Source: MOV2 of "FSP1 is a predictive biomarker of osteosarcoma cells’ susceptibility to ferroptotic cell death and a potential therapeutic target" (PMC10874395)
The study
The authors compare three human osteosarcoma cell lines, U2OS, MG63 and HOS. They test how each responds to drugs that induce ferroptosis, an iron-dependent form of cell death, and measure mesenchymal marker expression, migration and invasion.

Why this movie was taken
It is one of six movies (MOV 1-6) of the wound-healing assay. Cells were grown to full confluence in a 6-well plate, the layer was scratched with a p200 pipette tip, and the gap was filmed on a Leica THUNDER imager. No drug treatment is described for this assay. The caption does not say which of the three lines this file shows, and the frames carry no label. The view is a single greyscale panel with black side borders; no fluorescent marker is described. The paper gives a 24 h recording with images every 30 min, but this file has only 16 frames, so its real frame interval and time span are uncertain. No clock or scale bar is visible.

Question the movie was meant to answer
Do the cells at the edges of the scratch move into the cell-free area, and if so how, and how far?

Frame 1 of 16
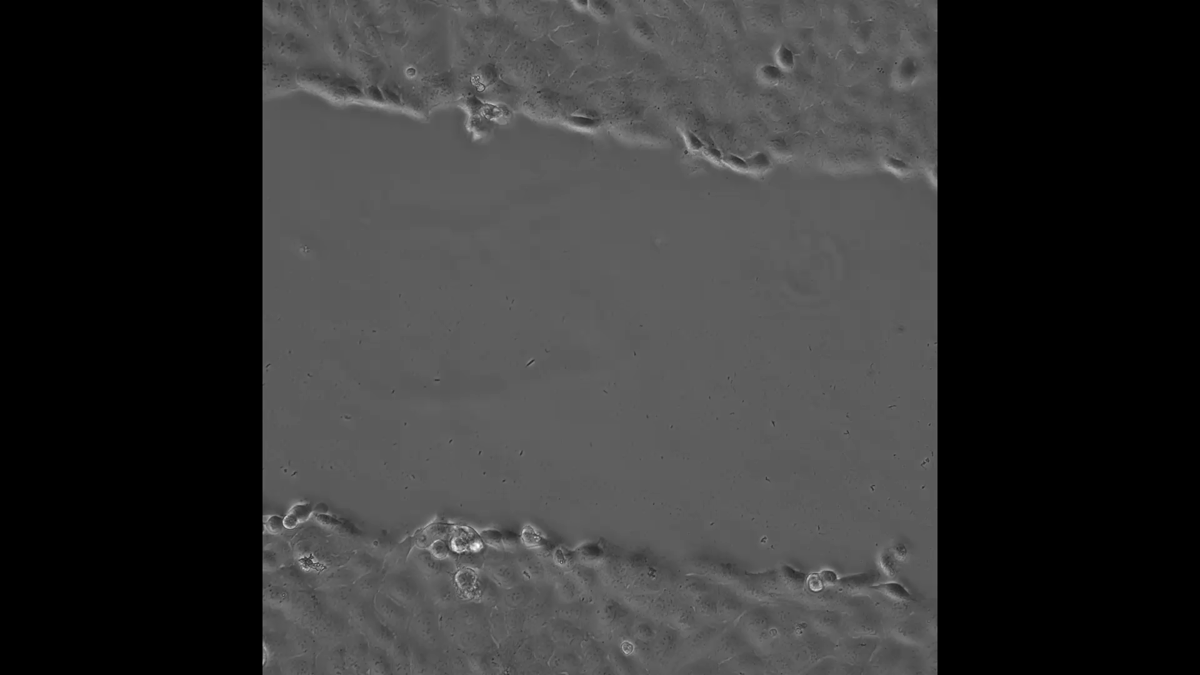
The system is a confluent sheet of human osteosarcoma cells, torn open by a pipette tip into two facing margins. Inside the sheet, each cell is held by adhesions to the plastic and hemmed in by its neighbours. Scratching removes that confinement on one side. In other cultured sheets, edge cells then polarise toward the space, with Rac- and Arp2/3-driven actin pushing out lamellipodia, new integrin adhesions gripping the substrate and myosin II pulling the cell body forward. Cells of mesenchymal origin often have weak cell–cell junctions, so the assay can show whether these advance as a joined front or break away singly. With no drug described, it probes their baseline motility.

The sheet looks freshly wounded. Both margins are fairly sharp, and no cells occupy the gap, which spans more than half the field. Behind them, cells lie flat and tightly packed, their low phase contrast indicating thin, well-spread bodies. Many edge cells are instead thick, compact or rounded, probably because the tip tore their adhesions and they recoiled or were pushed back. Highly refractile clusters on both margins are probably injured or partly detached cells. I see no broad lamellipodia clearly extending into the gap, so migration has probably barely begun.

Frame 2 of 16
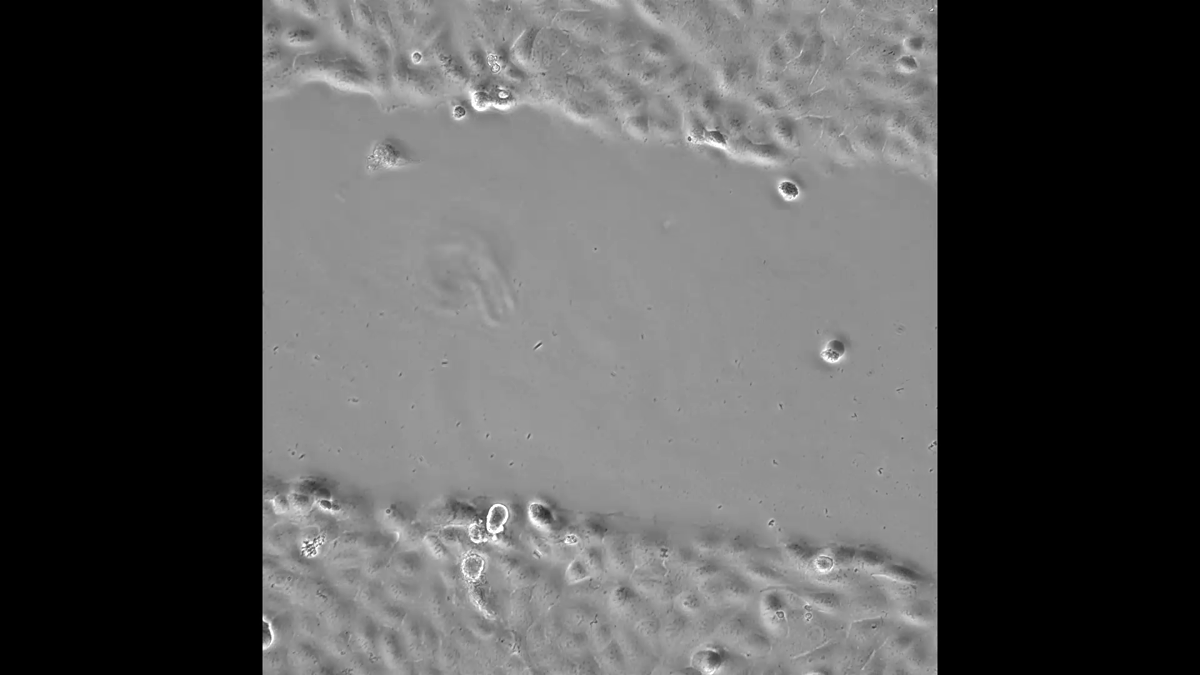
The edge cells are recovering from the scratch and starting to crawl. Once the drift of the field is discounted using fixed marks on the plastic, both margins have advanced slightly, by less than a cell length, and the gap remains wide. Many of the thick, compact cells on the margins have flattened into the sheet, so they are probably rebuilding integrin adhesions and pushing out actin-rich lamellipodia. The cells move as a mostly continuous front. Respreading of recoiled cells could account for much of this first gain.

The margins are also shedding or rearranging loose cells: the clump projecting from the far end of the lower margin is gone, supporting the earlier reading of partial detachment. Two rounded cells and one granular, partly spread cell now lie in the gap. At least the one far from either margin probably settled from the medium, so these are not evidence of single-cell migration. Rounded, refractile cells at the lower margin could be mitotic, injured or detaching.

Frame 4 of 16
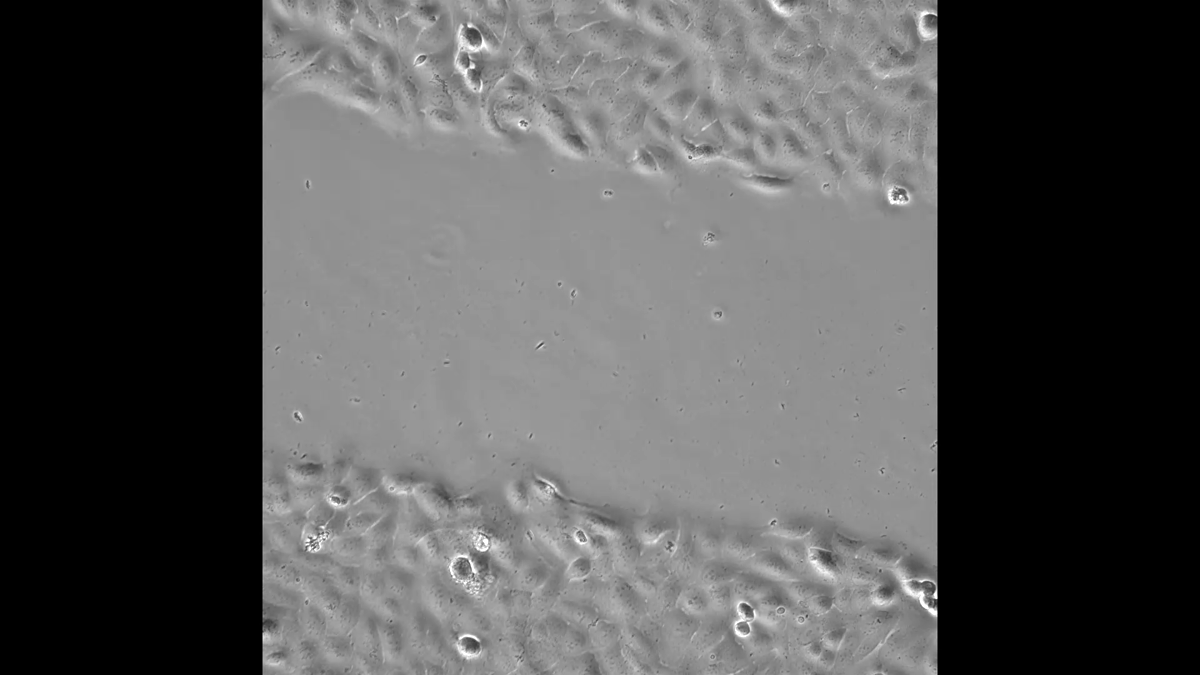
Both margins are now crawling into the gap as joined fronts. Against fixed marks on the plastic, each has advanced roughly half to one cell length across frames 3 and 4, narrowing the space by about a tenth. Flattening at the edge alone is unlikely to explain this continued gain, so edge cells are probably pulling on new adhesions while followers keep contact. The front is becoming uneven, and some edge cells lie stretched along it, but I see none breaking away.

The sheet is also proliferating. Several closely apposed, rounded pairs appeared behind the lower margin in frame 3, then were largely gone or flattened by frame 4, when another pair appeared elsewhere. These are probably daughters finishing cytokinesis and respreading. Division adds cells to the sheet, so closure may not measure migration alone.

The granular object I called a partly spread cell, and both rounded cells, have left the gap, so they were probably loose or only weakly attached.

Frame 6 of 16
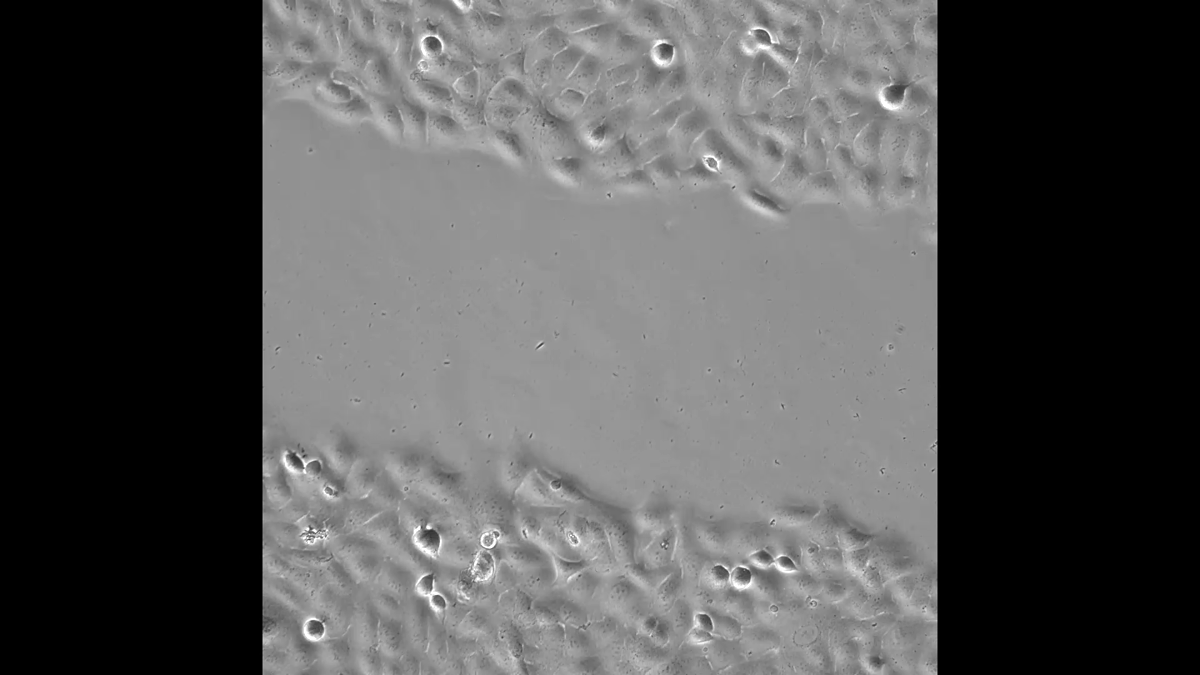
The sheet keeps advancing as two joined fronts, with no sign yet of cells scattering. Against marks on the plastic, each margin gains about another half cell length, narrowing the gap by roughly another tenth. Cells just behind part of the upper margin have boundaries running toward the space, so followers are probably crawling too, not merely being dragged. The elongated cell lying along that margin now projects slightly but moves with the front and stays attached. A notch in the lower margin is filling as its cells spread.

Division has become more conspicuous. In the upper sheet, a cell rounded in frame 5 becomes an apposed pair with one daughter already flattening, and several new pairs lie behind the lower margin, while most earlier pairs have respread. This supports the cytokinesis reading. Divisions deep in the sheet suggest ongoing proliferation, so I cannot attribute them to released contact inhibition. A granular cluster persists behind the lower front, probably damaged cells or debris.

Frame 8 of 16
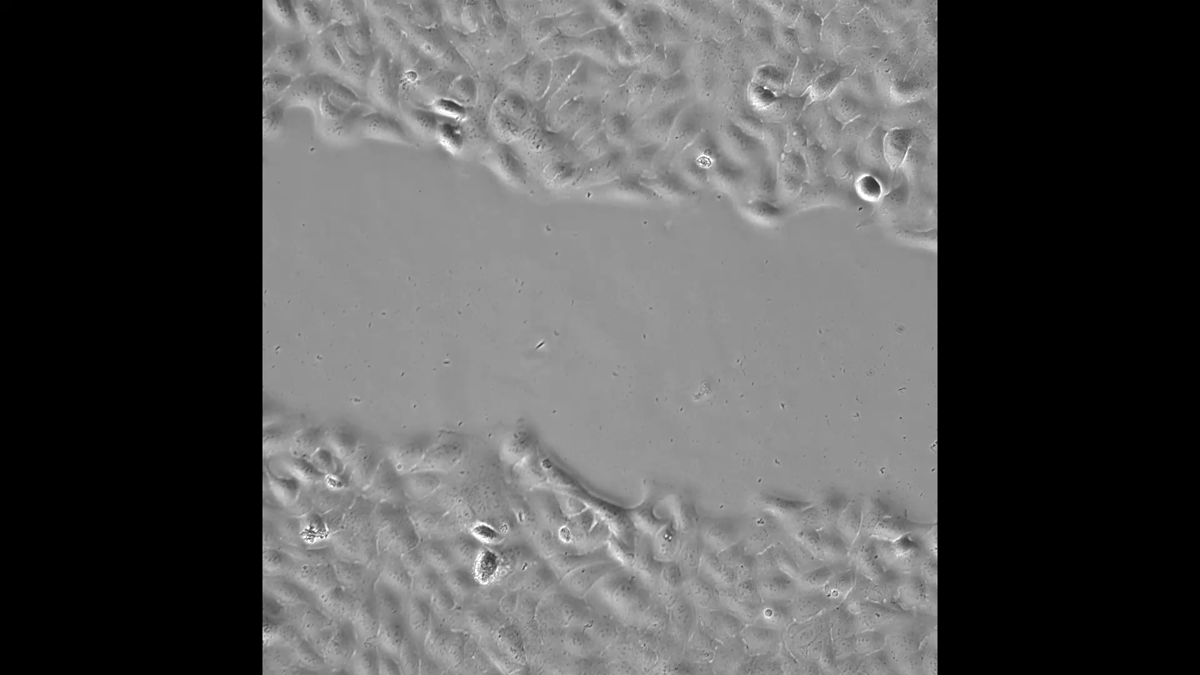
The two fronts are still advancing as connected sheets, but unevenly. Most stretches gain up to about half a cell length against the plastic. Two parts of the lower margin gain more: its far end, and the former notch, where a broad, very thin cell has spread forward until it is level with its neighbours. Beside it, one concave stretch has barely moved: its edge cells have thinned into a smooth, dark arc between two bulging neighbours. That arc is probably under tension, perhaps from myosin II acting along the edge, though without an actin label it could simply be cells stretched between faster neighbours. The elongated cell on the upper margin remains attached.

Division now clearly reaches the front itself. A rounded cell behind the lower margin became an apposed pair and then flattened, completing the sequence inferred earlier. On the upper margin, one edge cell rounded and respread, and a thick pair, probably new daughters, now sits there. Mitotic edge cells temporarily lose spread area, which may add to the unevenness. The lower sheet has few rounded cells now, probably chance variation between asynchronous divisions.

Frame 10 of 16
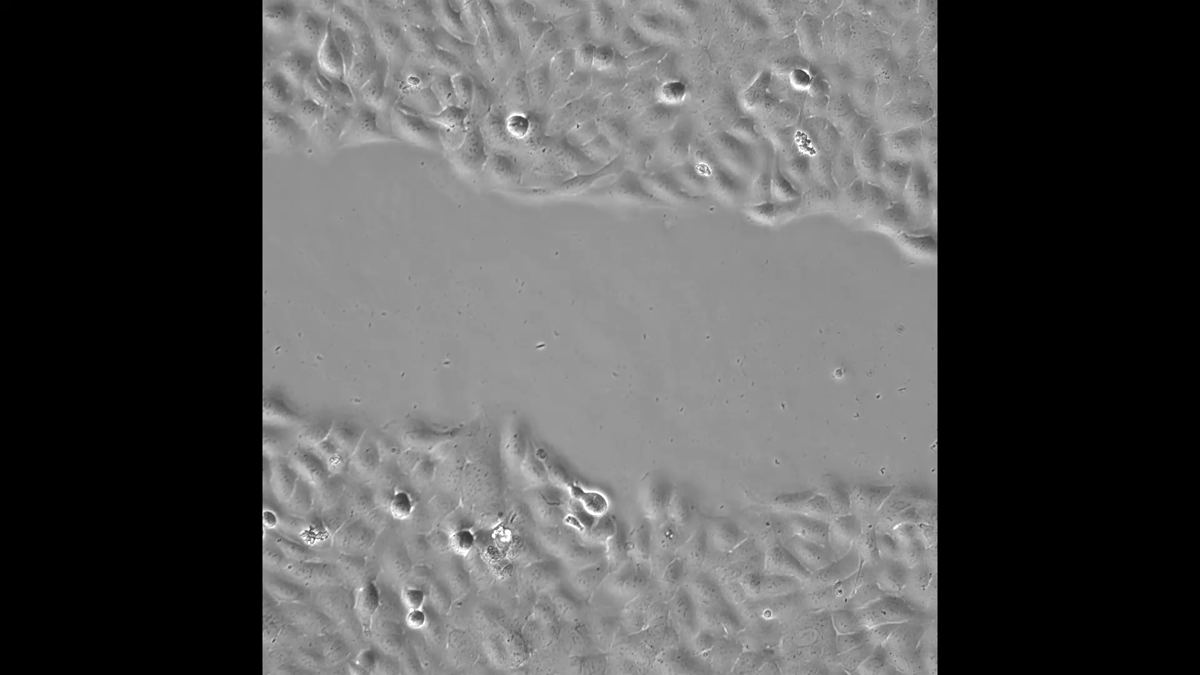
Both sheets keep creeping forward, but more slowly along much of the front: most stretches gain well under half a cell length against the plastic. There are two main exceptions. At the recessed end of the upper margin, edge cells spread into the notch and smooth the front. On the lower margin, the broad, thin cell in the former notch gains about half a cell length. I still see no cell crawling free. A granular cell in the gap in frame 9 was gone by frame 10, so it was probably loose.

Leading cells are now dividing. The elongated cell that had projected from the upper margin since frame 6 became a rounded pair in frame 9, and the likely daughters have since flattened in place at the edge. Division thus pauses advance locally without obviously opening the front.

The dark arc on the lower margin has collapsed at one end into a rounded, refractile cell with a short neck. This favours one or a few stretched cells over a continuous actomyosin cable, although mitosis or detachment could explain the rounding. Behind the broad cell, the granular cluster has broken into beads, probably dying cells fragmenting; its appearance cannot identify the type of death.

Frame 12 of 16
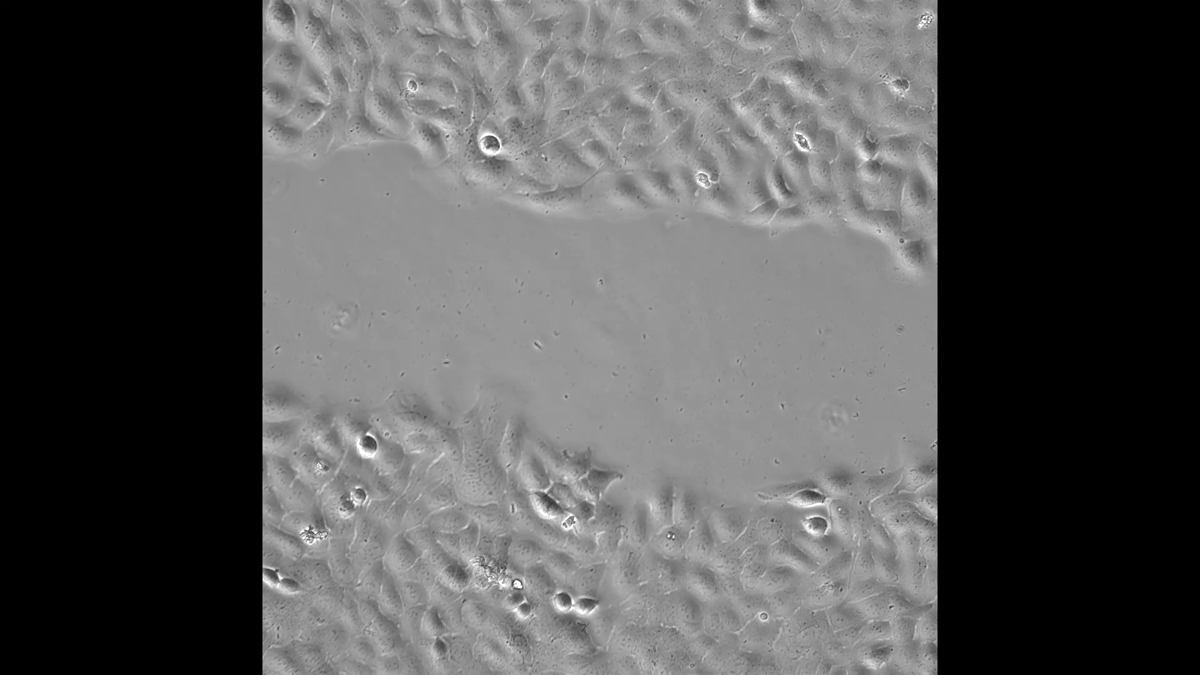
The lower sheet is now pushing forward partly through the broad, thin cell that filled its notch, which has spread a fan-shaped, probably actin-rich lamellipodium into the gap, with its long axis pointing forward. It behaves like a leader cell but keeps its neighbours alongside. That stretch gains roughly half a cell length against the plastic, while most of the upper front gains less and parts of both fronts hardly move.

The lagging stretch of the lower margin has recovered. The rounded cell there became compact, closely apposed bodies in frame 11, then spiky, spread cells reaching into the gap by frame 12. That argues against detachment and favours division, though simple respreading is possible. On the upper margin, the two likely daughters of the elongated cell stay side by side at the edge, with a clear boundary between them. Farther along, a different, spindle-shaped edge cell has slid a short way along the front, trailing a thin tail, still attached.

Elsewhere, rounded cells in both sheets became pairs, some already flattened. The granular cluster shifted away from the gap, against the sheet's advance, so it is probably loose remains lying on top.

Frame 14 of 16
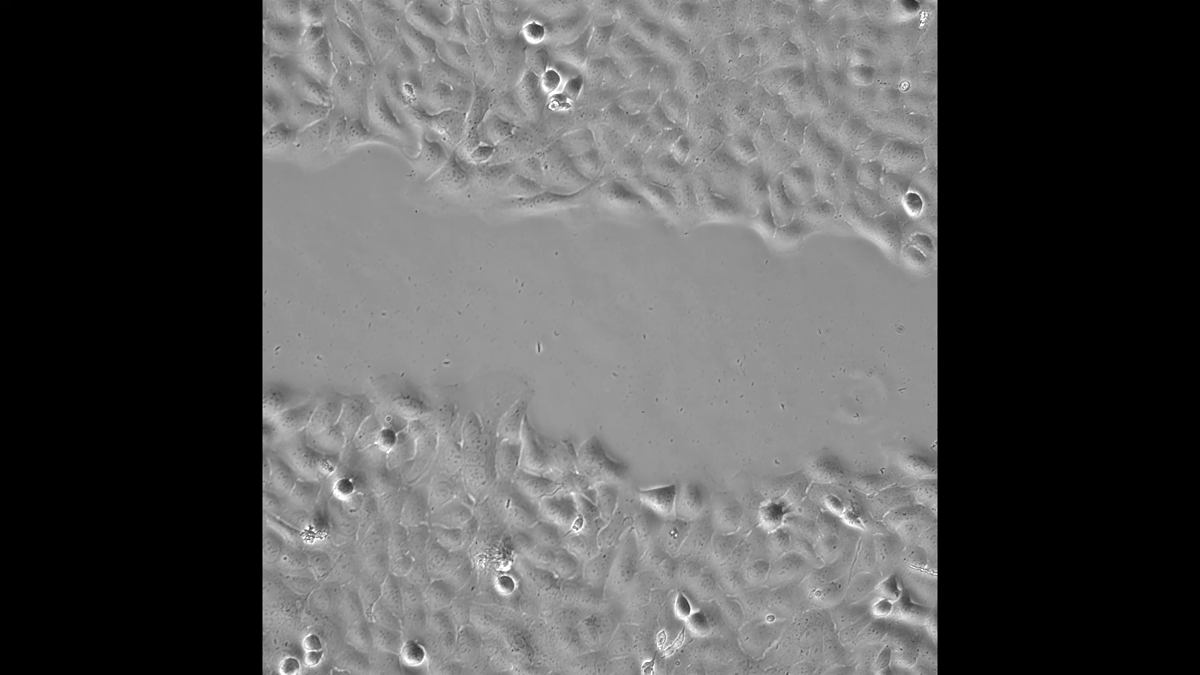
The fronts are still advancing together, and dividing edge cells are being incorporated without breaking them. Against the plastic, most stretches gain well under half a cell length. On the upper front, a blunt tip has pushed out, with smooth concave edges on either side. It forms where the elongated cell divided in frame 9, so its probable daughters have gone from a pause to a local lead. The concave edges are probably stretched between better-anchored points, though nothing here measures tension.

At the other protruding tip of the upper margin, a leading cell became a rounded pair in frame 13, then two flattened, apposed daughters by frame 14, with almost no net advance. Beside the broad leader cell, an edge cell became two stacked bodies in frame 13, and the forward one has since spread toward the gap. That division was probably aligned with the direction of advance. The leader's thick central body looks narrower, but its thin lamella has fanned out wider ahead of it, partly overlapping its neighbours, so it still appears to lead this stretch.

Granular clusters appear and vanish between frames, supporting loose debris rather than spreading death.

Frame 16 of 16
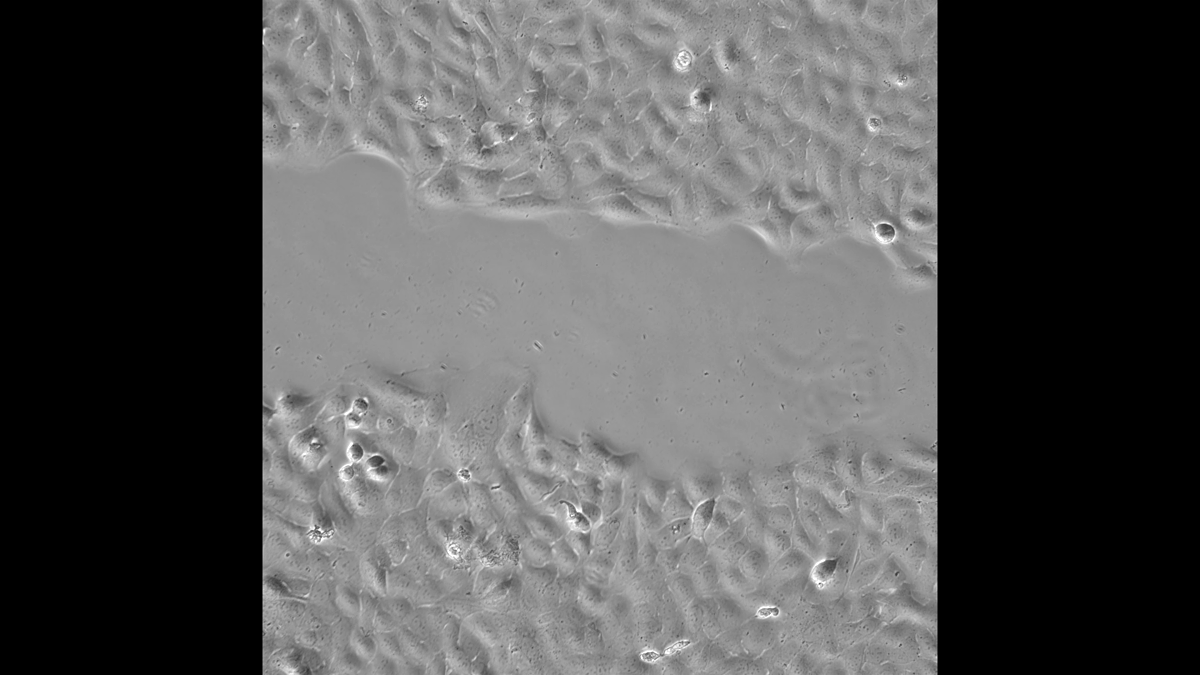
Both fronts end the movie still moving as connected sheets, and they have not met. Against the plastic most stretches gain only a small fraction of a cell length. The once-recessed end of the upper front stalls as a smooth concave arc, probably anchored at its flanks. The space now spans a little under a third of the field, down from more than half.

The broad leader on the lower front has widened, and its thin lamella fans forward from its own body. Several nucleus-like outlines lie within that body, most clearly in frame 15, so it is probably multinucleate, although overlapping neighbours could mimic this. At the opposite end of the upper front, at least one of the new daughters has stretched forward but remains tethered to the sheet; a neighbouring edge cell that lay along the concave margin has rounded, probably for mitosis.

A thin ribbon lying in the gap off the lower front in frame 15 is gone in frame 16, so it was probably loose debris rather than an escaping cell. Behind the lower front, rounded cells have become several adjacent pairs, so proliferation continues. Closure therefore reflects collective crawling, plus cells added by division, with no clear single-cell escape.

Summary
Scratching removes confinement from one side of a confluent osteosarcoma sheet. Edge cells probably respond with actin-driven protrusion and new adhesions, pulling forward while staying in contact with followers. Times are frame numbers only: 16 frames at 30 min would span 7.5 h, whereas sampling across 24 h would mean about 1.6 h per frame. Refractile pairs often flatten within one frame, which probably fits the longer interval better.

In frame 1 many edge cells are compact or rounded, and the gap spans about 60% of the field. By frame 2 they are respreading, and by frame 4 both margins are crawling as joined fronts. The fronts become uneven by frame 8, when a stretch of the lower margin lags as a dark arc while a broad, thin cell fills the notch beside it. The arc recovers by frame 12, as the broad cell spreads a lamella ahead of the front. From frame 8 the gap closes about half as fast as in frames 4–8. Cells round, form pairs and flatten throughout, including at the edge (frames 9–10 and 13–14), adding cells to the sheet. At frame 16 the gap remains open at a little under a third of the field.

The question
Yes: both margins enter the cell-free area, mainly as connected sheets. Against fixed marks on the plastic, each front advances about one and a half to three cell lengths over the movie, depending on the stretch; the broad cell's stretch gains most. The gap loses nearly half its width without closing. Protrusions at frames 12–16 stay attached to neighbours, and I saw no clear single-cell escape.

The movie answers the direction and manner of movement clearly, but distance only partly. Without a scale bar or clock there is no speed in micrometres per hour. Early respreading and cell division also contribute to closure. The cell line is unnamed, but the companion movies give a contrast: MOV1 shows a similar cohesive front that stays open, spindle-shaped cells in MOV3 and MOV4 reach singly into the gap, and the gaps in MOV5 and MOV6 are essentially covered by frame 11. MOV1 and MOV2 are therefore probably one line, the most sheet-like of the three.

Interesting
First, dividing edge cells are absorbed without breaking the front. The elongated cell on the upper margin divided in frame 9, and its probable daughters formed a protruding tip by frame 14. One pair beside the leader was probably aligned with the advance. Division may help extend the sheet. I am confident that edge cells divide, but unsure about orientation or contribution. Nuclear tracking of many divisions, with and without a cell-cycle blocker, would test this.

Second, one very broad, thin cell fills a notch in the lower front and leads it in frames 12–16. Several nucleus-like outlines suggest it is multinucleate, though overlapping cells could look similar. In an epithelial sheet, followers pull on future leaders before these look different (PMC6110746), so its lead need not be its own doing. I am confident of its size and position, but not of a causal role. DNA and membrane labelling and laser ablation of such cells would test this.

Third, smooth concave arcs form between protruding cells (frames 8, 14 and 16), and the front stays joined despite its mesenchymal origin, unlike the spindle cells of MOV3 and MOV4. This suggests tension carried through adherens junctions, perhaps N-cadherin or cadherin-11. I am confident of the cohesion, but tension and the cadherins are guesses. Cadherin and myosin imaging, laser cuts of the arcs and cadherin knockdown, compared across the three lines, would test it.

